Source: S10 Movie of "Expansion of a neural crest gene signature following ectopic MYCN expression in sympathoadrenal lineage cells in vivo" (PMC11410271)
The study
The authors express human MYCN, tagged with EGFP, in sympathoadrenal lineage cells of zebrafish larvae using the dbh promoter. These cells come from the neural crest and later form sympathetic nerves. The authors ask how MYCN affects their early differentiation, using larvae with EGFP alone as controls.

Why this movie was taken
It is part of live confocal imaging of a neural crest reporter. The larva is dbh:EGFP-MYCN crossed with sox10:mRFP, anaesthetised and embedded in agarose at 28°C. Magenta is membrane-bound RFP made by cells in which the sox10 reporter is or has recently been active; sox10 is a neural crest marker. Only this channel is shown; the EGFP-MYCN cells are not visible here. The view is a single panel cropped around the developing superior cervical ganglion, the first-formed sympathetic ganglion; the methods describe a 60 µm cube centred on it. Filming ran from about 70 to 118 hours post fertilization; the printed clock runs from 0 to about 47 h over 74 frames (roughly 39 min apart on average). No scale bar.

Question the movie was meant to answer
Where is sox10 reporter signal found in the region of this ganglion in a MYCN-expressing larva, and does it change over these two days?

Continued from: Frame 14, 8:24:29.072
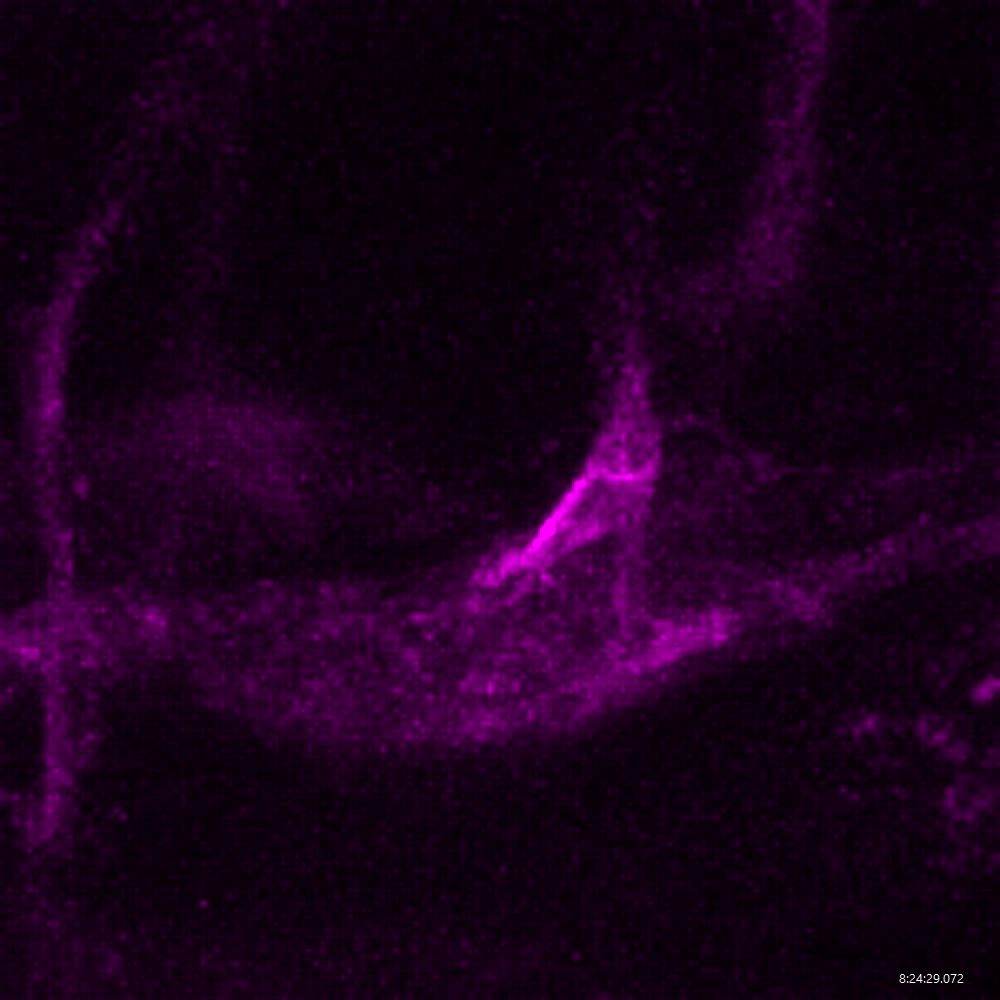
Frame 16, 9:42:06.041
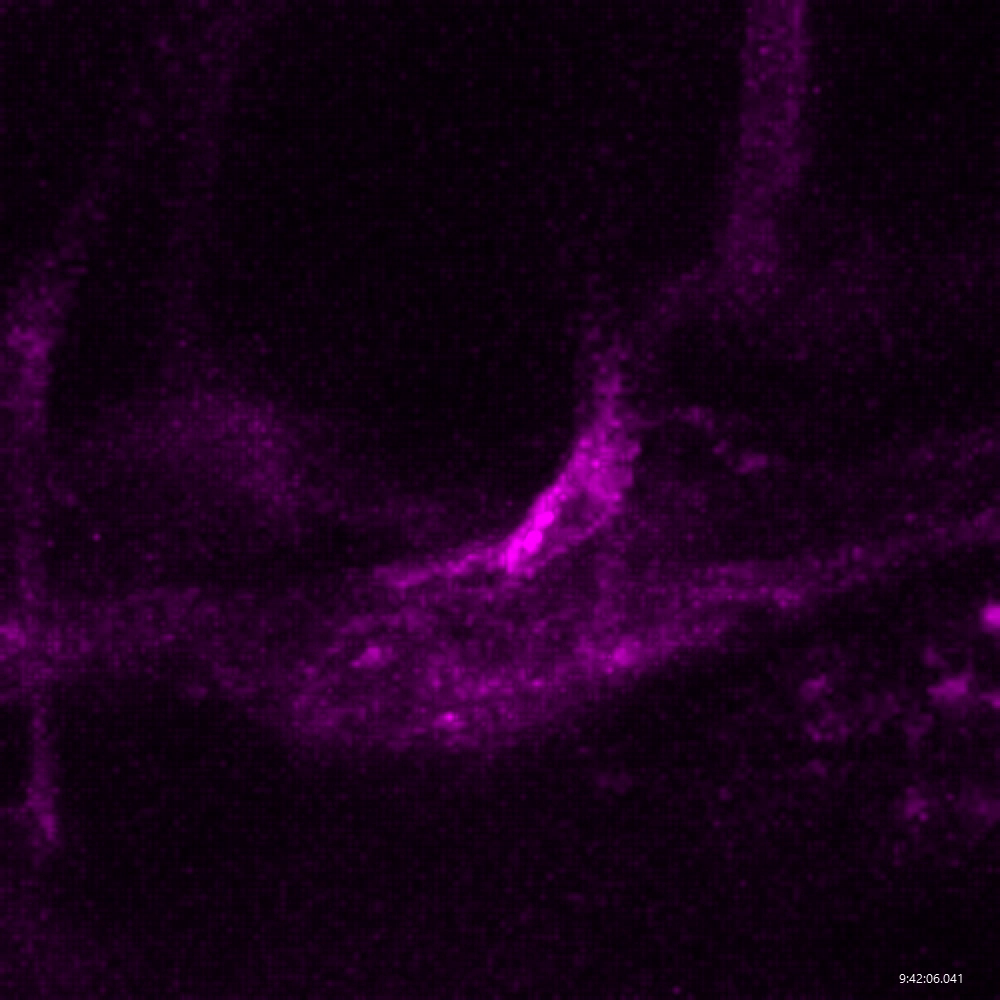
The ganglion is pulling apart along its length: reporter signal in the band between the two tracts falls to about a third of that in the meshwork, and the EGFP-MYCN cells thin out at the same place, leaving a rostral group and a bulging caudal one. In wild-type larvae the superior cervical ganglion also grows from small aggregates into two separate ganglia in an hourglass shape (PMC3675015), so this need not be an effect of MYCN.

The sox10-lineage cells at the fork enclose a small dim space at the foot of the thicker tract, probably glia or their precursors around an axon bundle or another cell. A ring of membrane closes below the crossing line, then persists as a softer-edged gap, so that line now looks more like the ring's upper rim than a boundary between two cells. Along the slanting limb, the smooth membrane line turns beaded, perhaps from membrane folding or vesicles. Below it, a thin labelled strand reaches farther along the band's upper margin at each time point, by more than the network's drift; a glial process may be extending, though tilt could expose an existing one. The straight limb fades and faintly returns, favouring focus over retraction.

The small bodies caudal to the junction, probably fin cells, come farther into view but remain separate.

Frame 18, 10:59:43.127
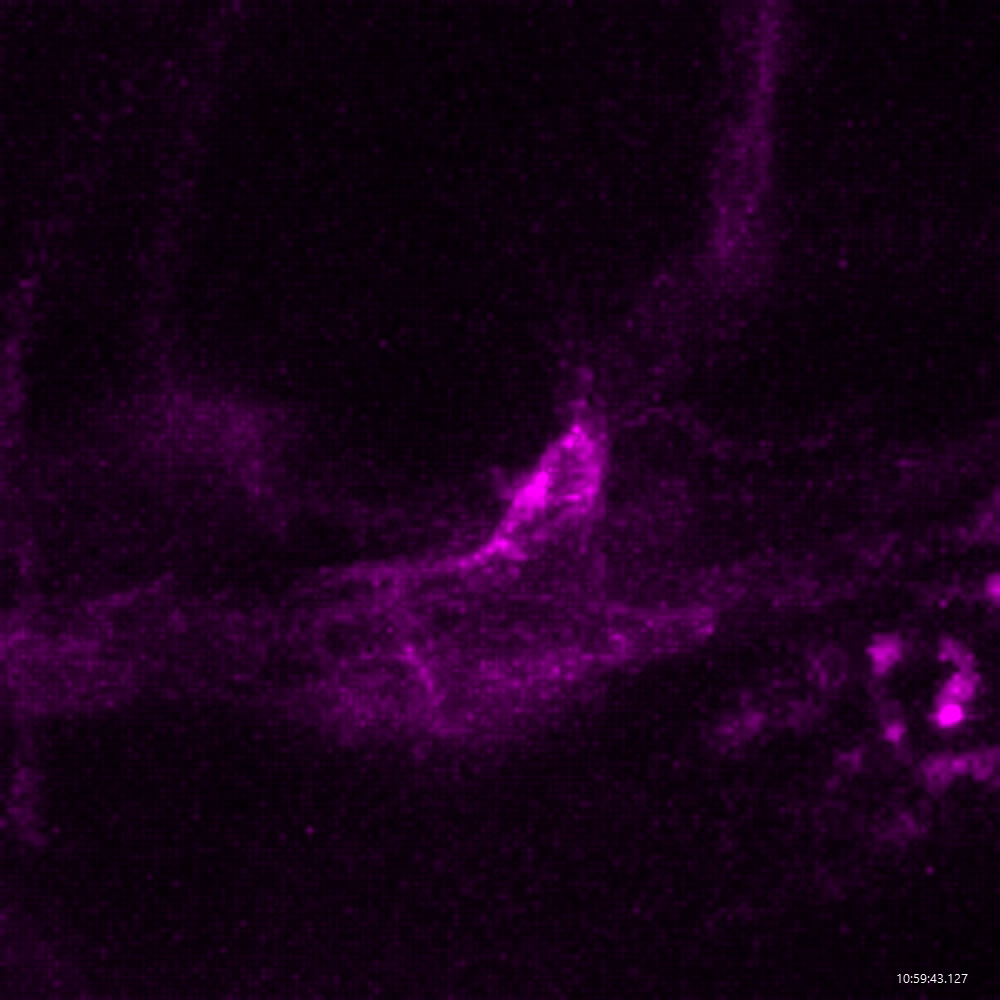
The ganglion continues to divide into two groups. Reporter signal between them stays at about a third of the meshwork's, the EGFP-MYCN cells leave the gap nearly empty, and the meshwork shortens toward the fork.

The sox10-lineage cells at the fork keep enclosing a small dim space, which strengthens the idea of glia or their precursors around an axon bundle or another cell. The space first appears as a triangle closed by a thin lower strand, then as a bright-edged loop crossed by finer membranes. The slanting limb went from beaded to smooth, then to a brighter, uneven form, so the beads probably reflected focus or fine texture rather than lasting vesicle formation. From the limb's foot, the strand along the band's upper margin again reaches farther than the network drifts, keeping glial extension plausible. The fine side process briefly appears continuous with the tract, then fades but remains traceable, favouring focus over retraction.

The meshwork's bright spots did not last, so they were not evidence of new cells. Caudal to the junction, the separate bodies shift farther than the network. In the wider view they are beads of the ribbon-like structure running from the probable pectoral fin, so fin movement or growth can explain this without cell migration.

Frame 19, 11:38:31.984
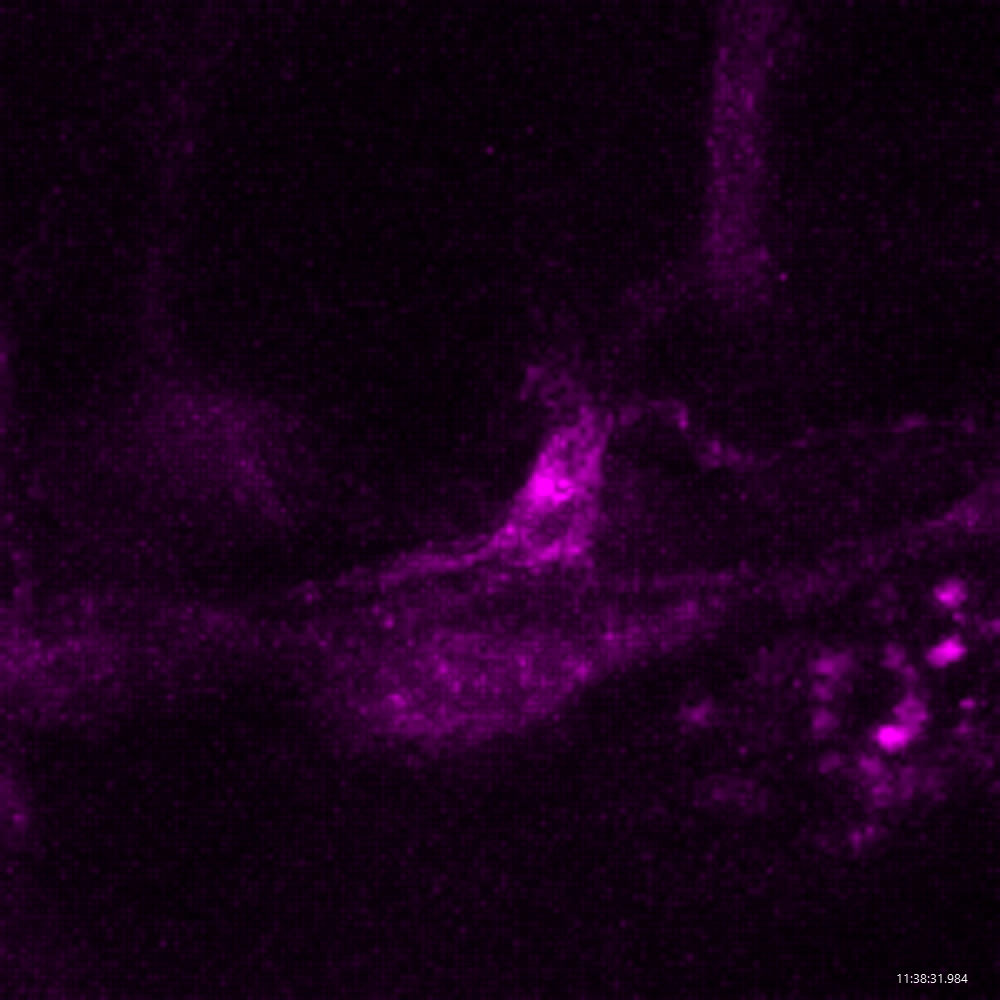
The separate sox10-reporter bodies caudal to the junction move as a group relative to the settled ganglion and nerves. An arc of bodies around a dark space keeps its shape and shifts toward the meshwork by about 5 µm in 39 minutes, while the tract moves less than 1 µm. In the wider view of the same larva these bodies are beads along a ribbon continuous with the organ behind the ear, probably the pectoral fin, whose cartilage cells could carry the reporter; other zebrafish chondrocytes are sox10-marked (PMC6398980). Movement of the fin at another depth therefore fits better than cells migrating to the ganglion, and none joins the network.

At the fork, the enclosed space gives way to a mottled, broader foot, so it cannot yet count as a lasting axon-bundle or cell outline. The fine side process again meets the tract, supporting focus loss over retraction. The gap between the rostral and caudal groups of the ganglion deepens to about a quarter of the meshwork's reporter signal. The meshwork's short strand is gone, and the upper-margin strand shows no clear further extension.

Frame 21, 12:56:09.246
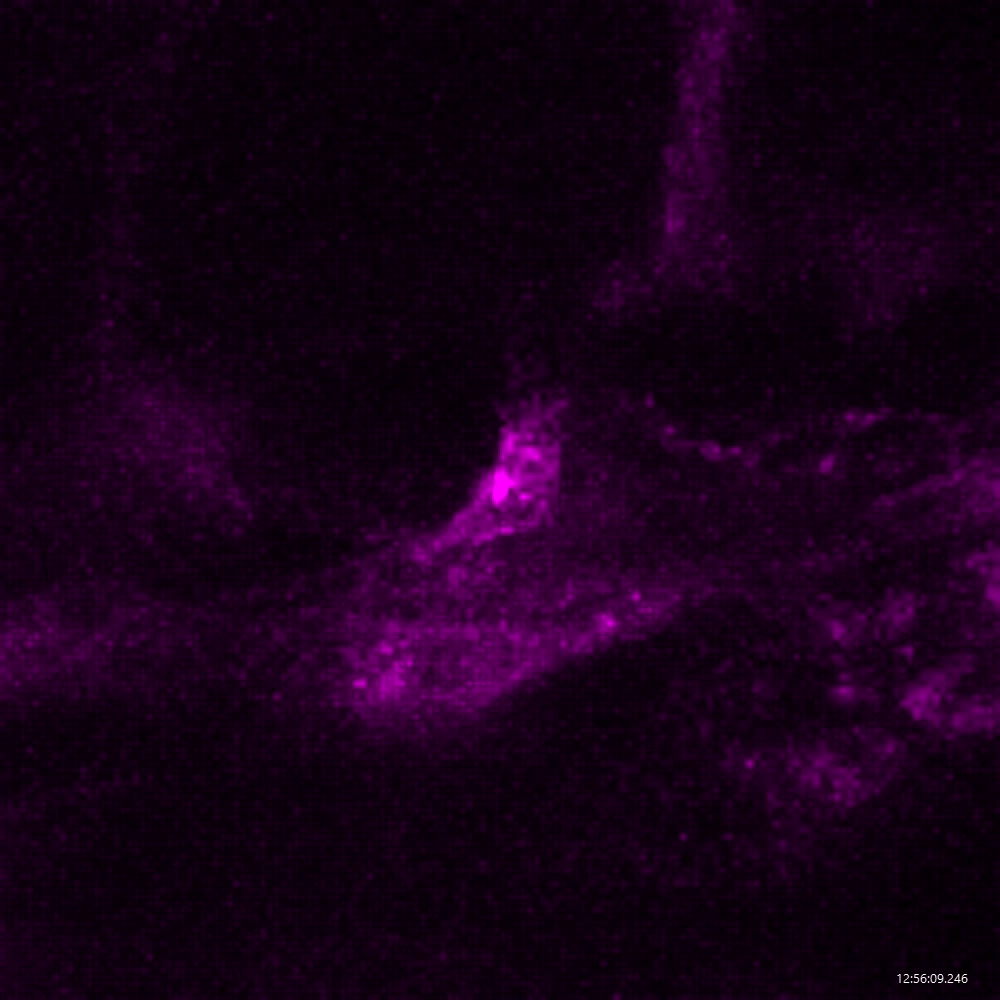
The caudal part of the ganglion is now a compact wedge under the nerve fork, separated from a faint rostral group by a gap holding less than a fifth of the meshwork's reporter signal. The EGFP-MYCN cells show the same gap, so the ganglion itself has condensed and divided; loss of reporter alone would not do this. The meshwork is brighter along its sharp lower edge and at its lower end, where MYCN cells are crowded.

Both tracts and the meshwork shift together again. A faint oblique bridge joins the upper tract to its foot, then partly fades, strengthening the view that glia or their precursors line one bending nerve. Membranes at the foot first outline a loop, then a compact lattice around smaller gaps. The loop's return fits a dim core that moves in and out of focus, but not yet a single lasting cell. The strand along the band's upper margin loses its far end, so my glial-extension idea weakens; retraction or focus loss are both possible.

Caudal to the junction, the separate bodies dim and their arc breaks up. As beads of the probable pectoral fin, they may simply be turning out of the cropped depth.

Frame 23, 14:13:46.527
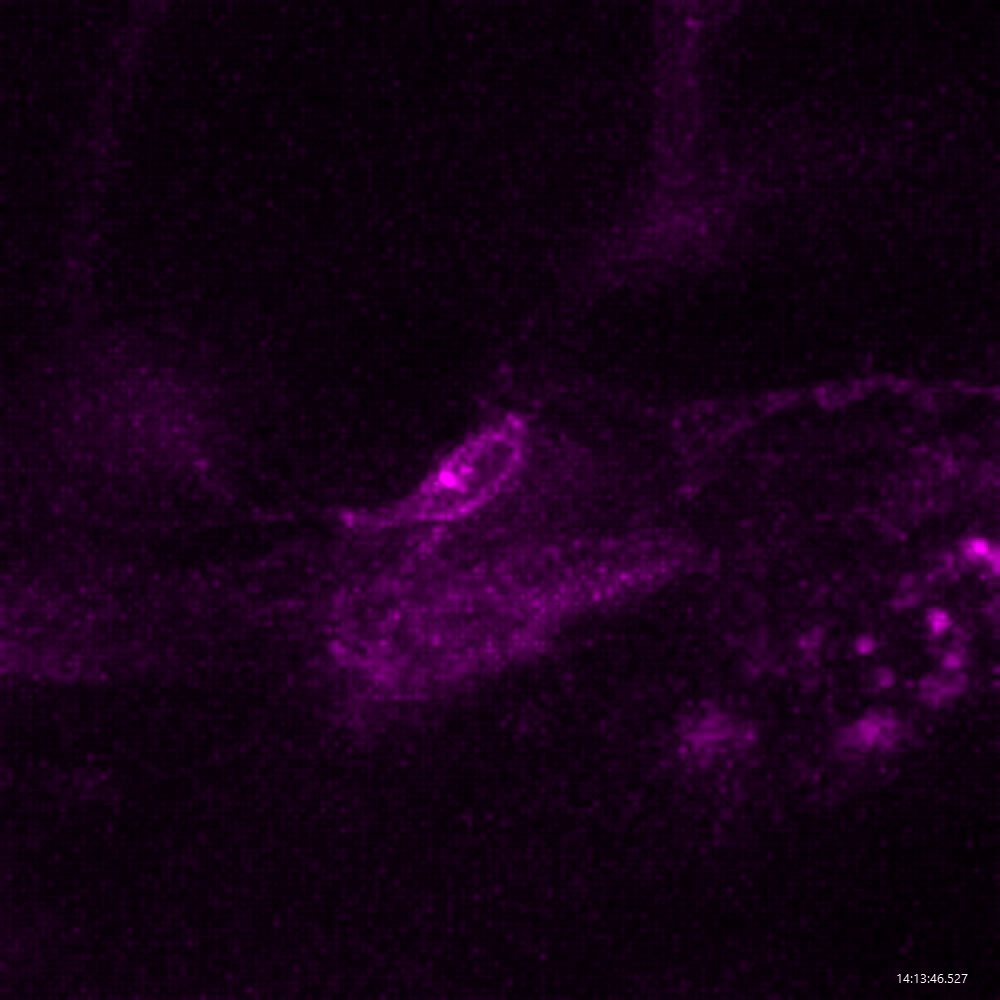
The labelled foot of the thicker tract now looks like a single sox10-lineage cell without detectable EGFP-MYCN, probably a Schwann cell or its precursor. Its lattice gives way to a rounded membrane outline, then to a slender spindle with a dim interior and one bright inner spot, perhaps membrane RFP in the Golgi or endosomes. The dim space I read as an axon bundle or another cell may therefore be this cell's own cytoplasm and nucleus. The rounded-to-spindle change could be elongation along the nerve, though tilt or focus may contribute. The EGFP-MYCN cells lie just below it as a compact mass within the meshwork, still separated from the rostral group.

From the spindle's tapered end, a thin process lies farther along the band's upper margin than network drift explains, and a faint thread nears the thinner tract. This revives glial extension, or re-exposes the strand lost earlier. The oblique bridge strengthens, then fades again.

The meshwork's bright spots blur, so they were not new cells. Caudal to the junction, the separate bodies sharpen into compact spots around a dark space, like the two bead-lined margins of the probable fin in the wider view; none joins the network.

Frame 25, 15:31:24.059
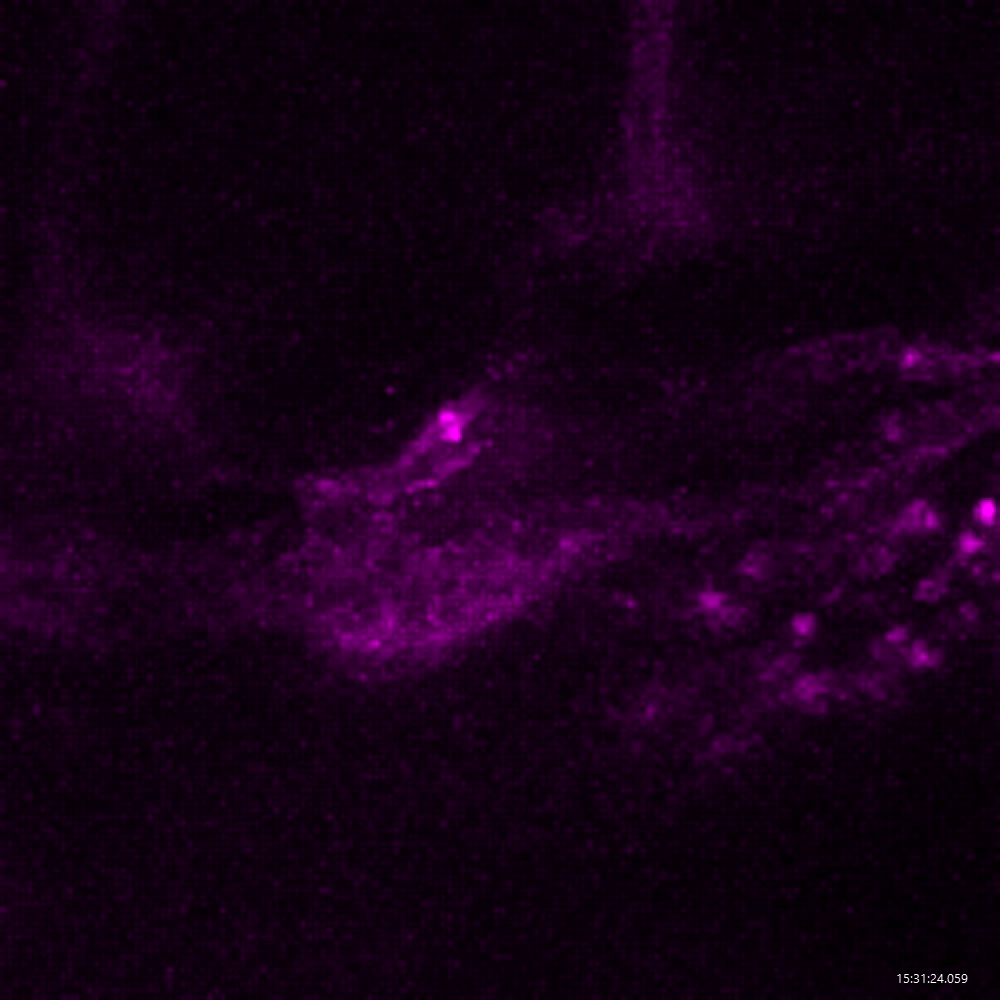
The sox10-lineage cell at the foot of the thicker tract appears to be sorting labelled membrane internally. Bright grains first fill its interior, then give way to a compact, two-lobed spot nearer its upper end, which moves relative to the drifting network. Endosomes or Golgi may be clustering, which supports the single-cell reading, though the clear outline is lost and the optical section may now graze the cell's surface. Its lower process only keeps pace with the drift and the thread toward the thinner tract fades, so glial extension is not sustained.

From the meshwork's caudal tip, a faint labelled strand now continues away from the fork, probably more of the nerve-lining network coming into view. The fine side process loses its near end, as it has before. The gap between the meshwork and the rostral group persists.

Caudal to the junction, one compact body tentatively moves toward the meshwork faster than its neighbours. The wider view places all of them on the beaded ribbon from the probable pectoral fin, whose tip is shifting toward its base beside the ganglion; a bending or turning fin could move beads unequally, so this is not evidence of independently migrating cells. None joins the network.

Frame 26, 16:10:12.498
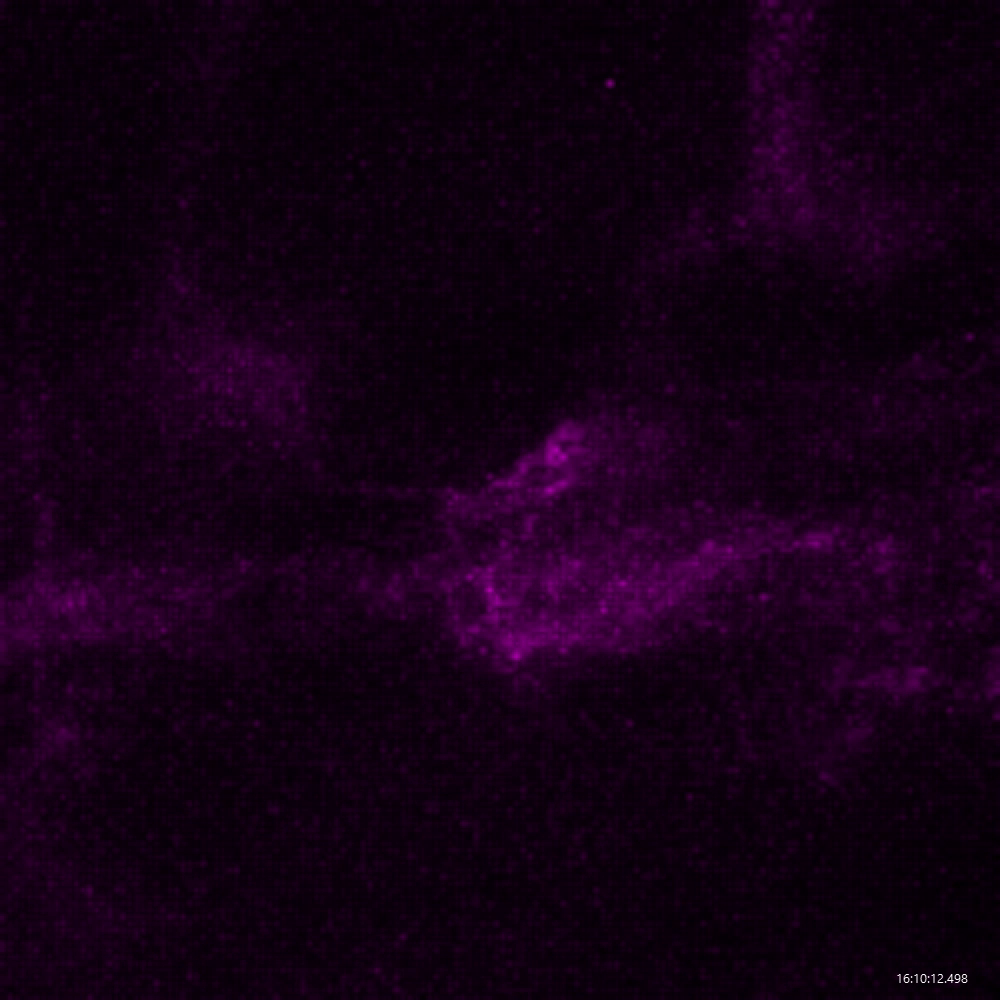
The sox10-reporter network stays intact around the nerve fork, although the tracts, band and meshwork jump together by much more than the usual drift, and most signal dims. In the wider view the whole larva jumps at this step, so it was repositioned and the crop redrawn around it; glial migration or loss of sox10 activity is not needed.

The probable glial cell at the tract's foot loses its intense two-lobed spot and now shows small membrane loops. This weakens my idea of endosomes or Golgi clustering, since a different optical section could remove the spot. From its lower end, a faint thread again follows the band's upper margin, so the process had probably left focus.

At the meshwork's end nearest the fork, labelled membranes outline a dim pocket. EGFP-MYCN cells fill this end of the meshwork, so the pocket may be the interior of one membrane-labelled ganglion cell, but it is seen only once. At its other end, the strand is clearer, supporting continuity with the nerve-lining network. Most separate bodies vanish into diffuse patches, yet the beaded fin ribbon is still present in the wider view, so they left the cropped depth rather than died or departed.

